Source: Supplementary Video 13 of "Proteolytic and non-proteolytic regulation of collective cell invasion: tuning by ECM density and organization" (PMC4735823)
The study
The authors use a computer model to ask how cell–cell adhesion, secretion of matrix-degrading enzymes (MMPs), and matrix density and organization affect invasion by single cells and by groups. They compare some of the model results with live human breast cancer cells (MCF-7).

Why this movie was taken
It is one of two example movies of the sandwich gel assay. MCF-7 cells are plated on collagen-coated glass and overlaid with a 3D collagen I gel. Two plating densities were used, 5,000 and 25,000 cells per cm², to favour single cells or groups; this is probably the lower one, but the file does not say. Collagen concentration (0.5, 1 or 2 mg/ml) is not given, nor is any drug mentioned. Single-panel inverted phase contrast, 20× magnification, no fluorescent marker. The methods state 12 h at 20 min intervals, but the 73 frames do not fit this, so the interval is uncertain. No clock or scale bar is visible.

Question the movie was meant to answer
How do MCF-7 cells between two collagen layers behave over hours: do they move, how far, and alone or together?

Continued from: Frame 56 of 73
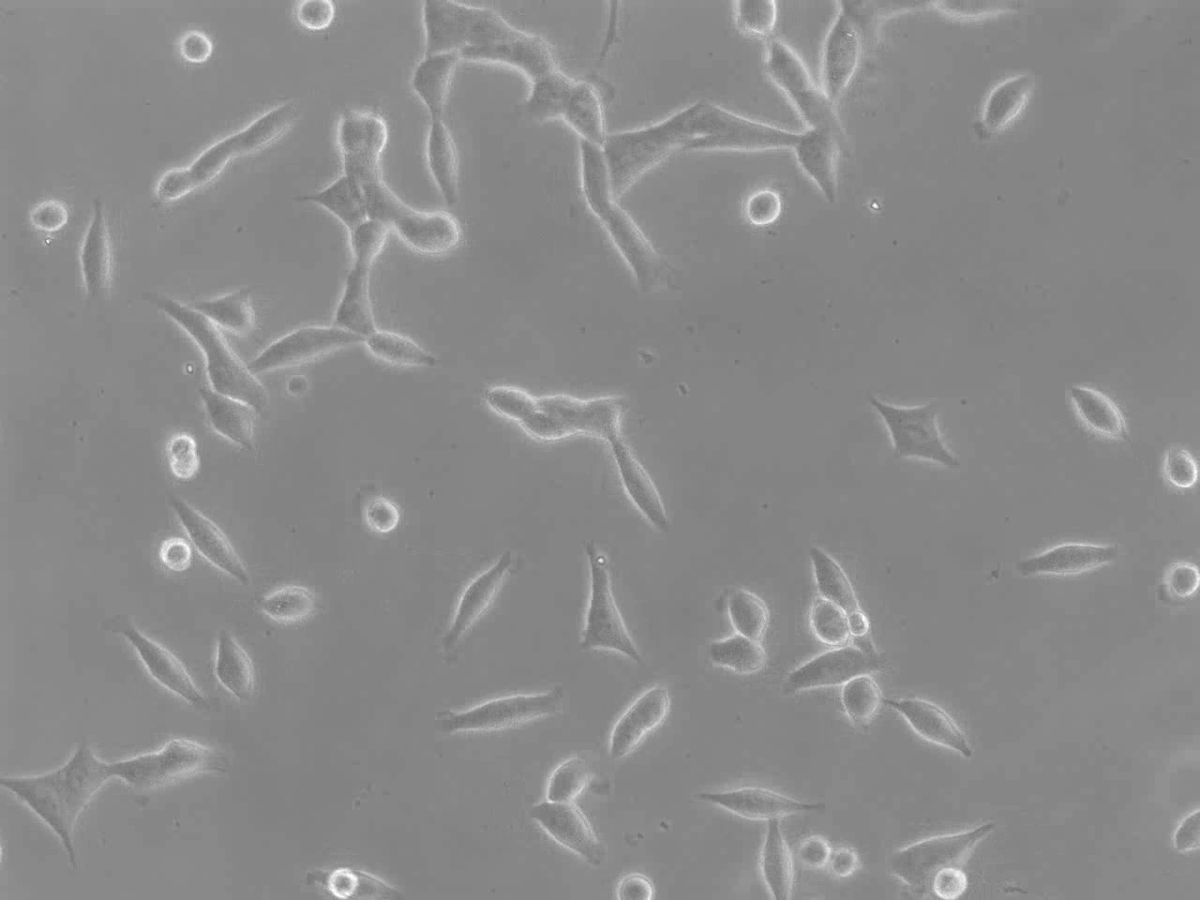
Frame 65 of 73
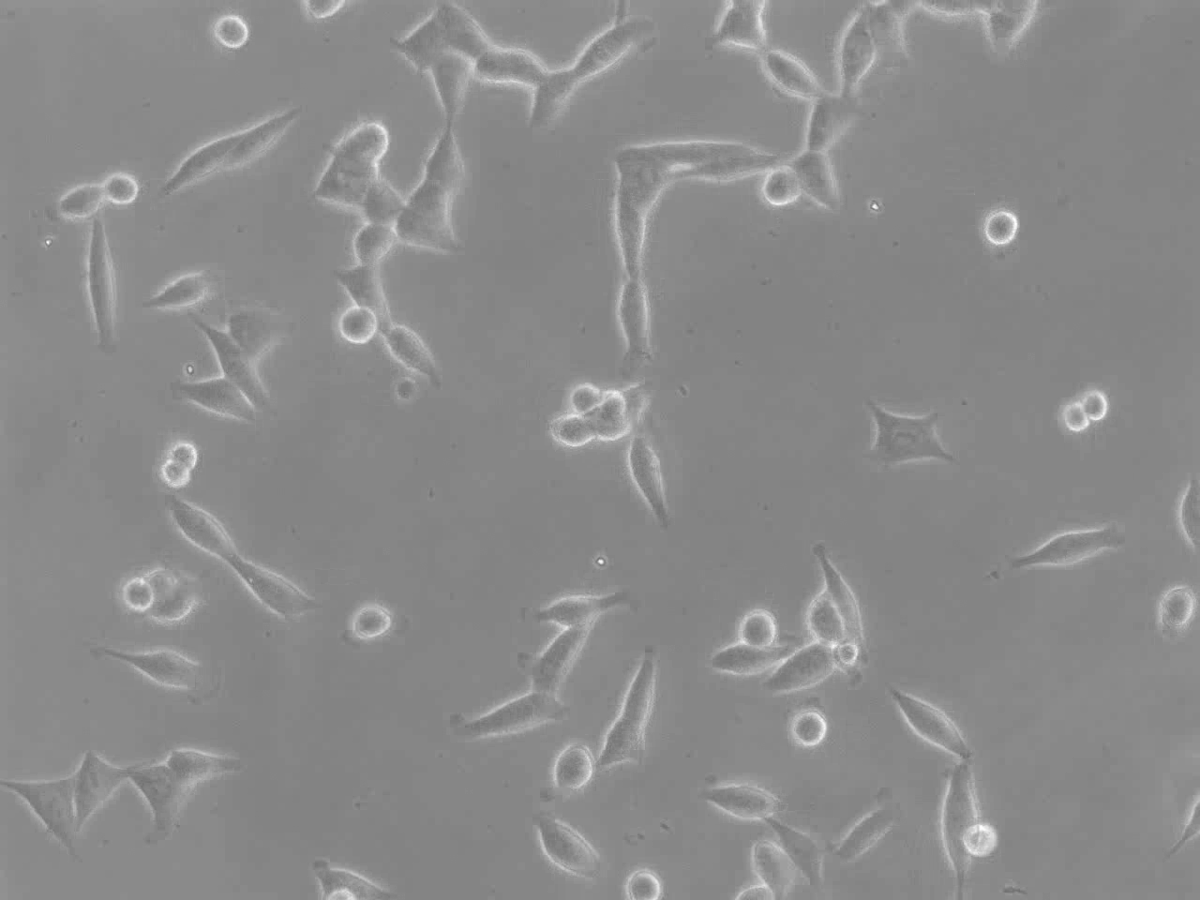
The network's remade link fails at the clump side again, so recovery there was temporary: the clump's end cell recoils and rounds within one interval, while the cell that had reached it stays with the long cell and folds with it into a right angle. The lower partner at the bend then shortens and stretches downward until its tip nears the central group. Meanwhile the upper clump joins the upper-left strand, whose left arm lets go of its spread neighbours and rounds up abruptly but stays in the strand, perhaps entering mitosis.

Singles also assemble into chains. Below centre, two spindles join as a third rounds up, moves in beside them and respreads as the chain's end. At left, an oval cell extends to a spindle, attaches and elongates end to end with it; a passing round cell nears that pair but turns away, possibly because its polarity shifted.

Division goes on inside groups as well as outside them. In the central group a cell rounds up and splits into two that stay attached. At right, the former rear cell of the far-right pair rounds up, then divides about four frames later, showing the mitotic sequence in one cell. The four-pointed cell still stays put.

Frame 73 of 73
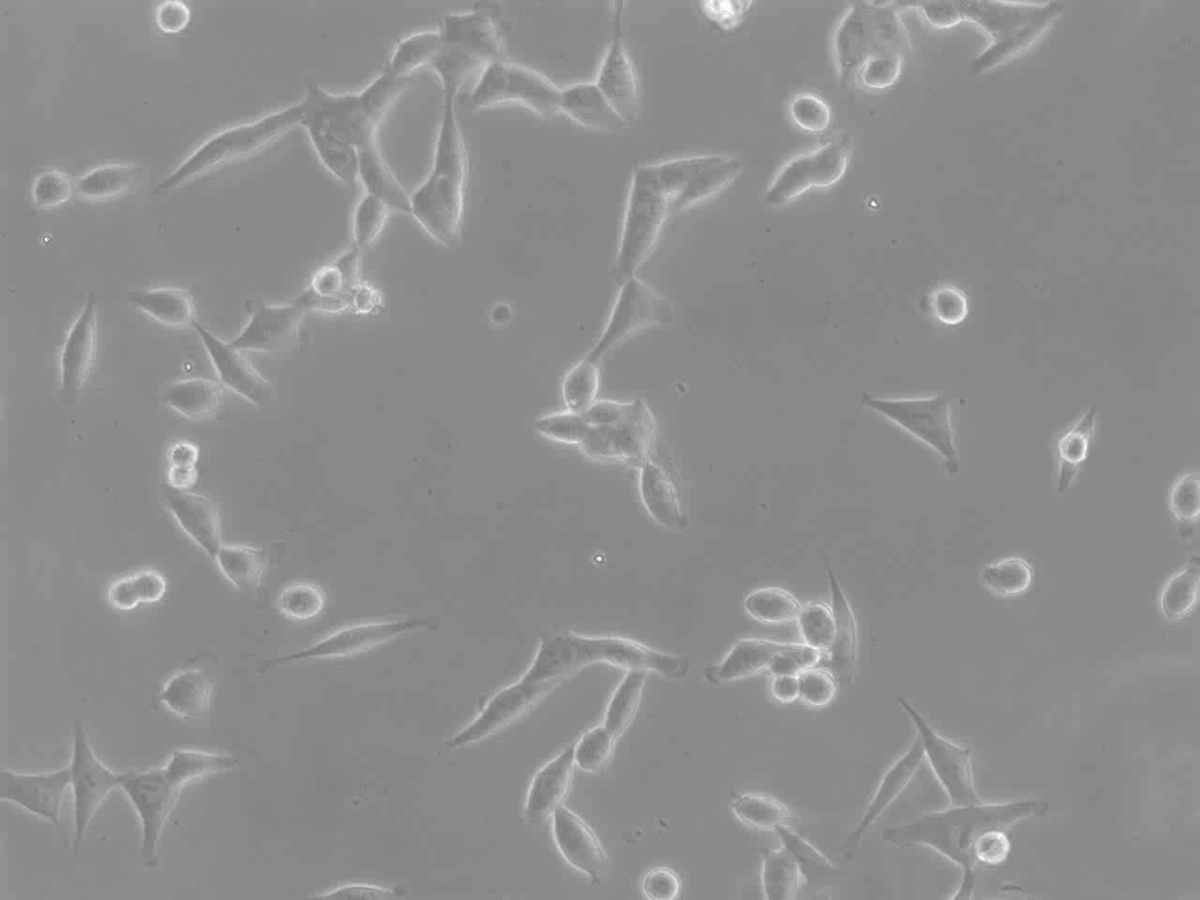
Traction still breaks and rebuilds cell groups at the end, so cohesion is real but reversible. The upper-right chain holds, then collapses abruptly: the long bent cell loses contact, and the cells below round up. Two remain as a round pair that later respreads with its contact intact. The lower-left end-to-end pair also ruptures, its upper partner rounding and then re-extending against a different neighbour. Meanwhile the upper clump and strand close into a loop and gain a spindle, and the strand's former spread neighbour reaches back to it. The central column first pulls away, then reaches down again and attaches to the group below.

The strand's rounded cell brightens about four frames after rounding and resolves into two overlapping round bodies, so it most likely divided, partly along the viewing axis. The strand's own tip cell recoils beside it and turns rough and blebbed; that may be contraction after release or early death, which three-dimensional collagen can trigger in MCF-7 cells in other work (PMC4638154). The four-pointed cell loses a corner within one interval but hardly moves, probably because its other adhesions hold.

Overall, these cells move alone and together. Most take short, interrupted steps, and only a few singles and one pair kept a direction for many frames. The movie cannot show whether they degrade collagen.

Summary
These MCF-7 cells balance three forces: grip on collagen, actomyosin pulling and cell–cell adhesion, probably mainly E-cadherin. The interval is uncertain: 73 frames would span 12 h at 10 min or 24 h at 20 min. In nine cells followed from rounding to splitting, this took two to five frames, mostly four. With mitosis of about 52 min, as in HeLa cells (PMC3180452), that fits roughly 10–20 min per frame. Times are therefore frame numbers.

At frame 1 many cells are round, alone or in pairs and small clumps. Through frames 2–14 cells put out protrusions, spread and retract; some pairs separate as their contacts thin, while others hold. Cells divide throughout (about frames 3–68), and some daughters respread still joined, so division as well as migration builds groups. The upper central pair stretches, shortens and swings around a persistent neck until about frame 28.

From frame 28 groups merge, and by frame 38 the upper groups form a branching network. One link fails at the clump side by frame 47, re-forms by frame 56 and fails there again by frame 65. By frame 73 more cells are spread and many lie in chains or loops, although singles remain. Junctions are thus cohesive but reversible, and cells exchange partners throughout.

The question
Partly answered. The cells do move, both alone and together. Singles often cover about two cell diameters in one direction (frames 14, 33), and one lower-right single ends about four diameters away after one turn (frames 23–42), but many keep changing direction and gain little. The clearest sustained movement is joint: the right-hand pair travels about eight cell diameters outward with its junction intact (frames 1–37), then stalls and parts at frame 51. Two sisters also move about two diameters together (frame 6). Larger groups mostly stretch, recoil and exchange partners rather than migrate (frames 38–73). Singles join groups (frames 28, 47) and leave them (frames 33, 38).

Without a scale or a certain interval, speeds cannot be given. The companion movie (Supplementary Video 14) starts visibly denser and more clumped, so this is probably the lower density, but two movies cannot show the effect of density, collagen concentration or MMPs, and collagen itself is not visible.

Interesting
First, some cell–cell junctions outlast matrix adhesions. The upper central pair keeps its neck through repeated retraction of its ends (frames 1–28), and the right-hand pair stays joined while it migrates (frames 1–50). Cadherin coupling may reinforce under load. The persistence is clear; the mechanism is a guess. Test it with E-cadherin and paxillin reporters, E-cadherin blocking and a junction tension sensor.

Second, rounded cells can travel steadily behind blunt protrusions (frames 14, 20, 33), although other round cells divide, one of them only after staying round for about 19 frames (frames 3–22). Steady travel could be a low-adhesion, pressure-driven mode or ordinary adhesion-based crawling. I am fairly sure of the movement, but unsure of the mode. Test it with LifeAct imaging, and integrin blocking or ROCK inhibition.

Third, a bright round body rides on the large lower-right spread cell from frame 1 to frame 73, apart from brief cropping at the field's edge, without dividing or spreading. A similar body on the upper-left spread cell instead flattens against that cell's edge (frames 38–47), so that one was probably a living neighbour. The lower-right body could be a cell lying above, or a cell-in-cell structure; MCF-7 cells undergo entosis, mainly when deprived of matrix (PMC12524069). My confidence in entosis is low. Test it with two-colour mixed cells, confocal stacks and LAMP1 staining.

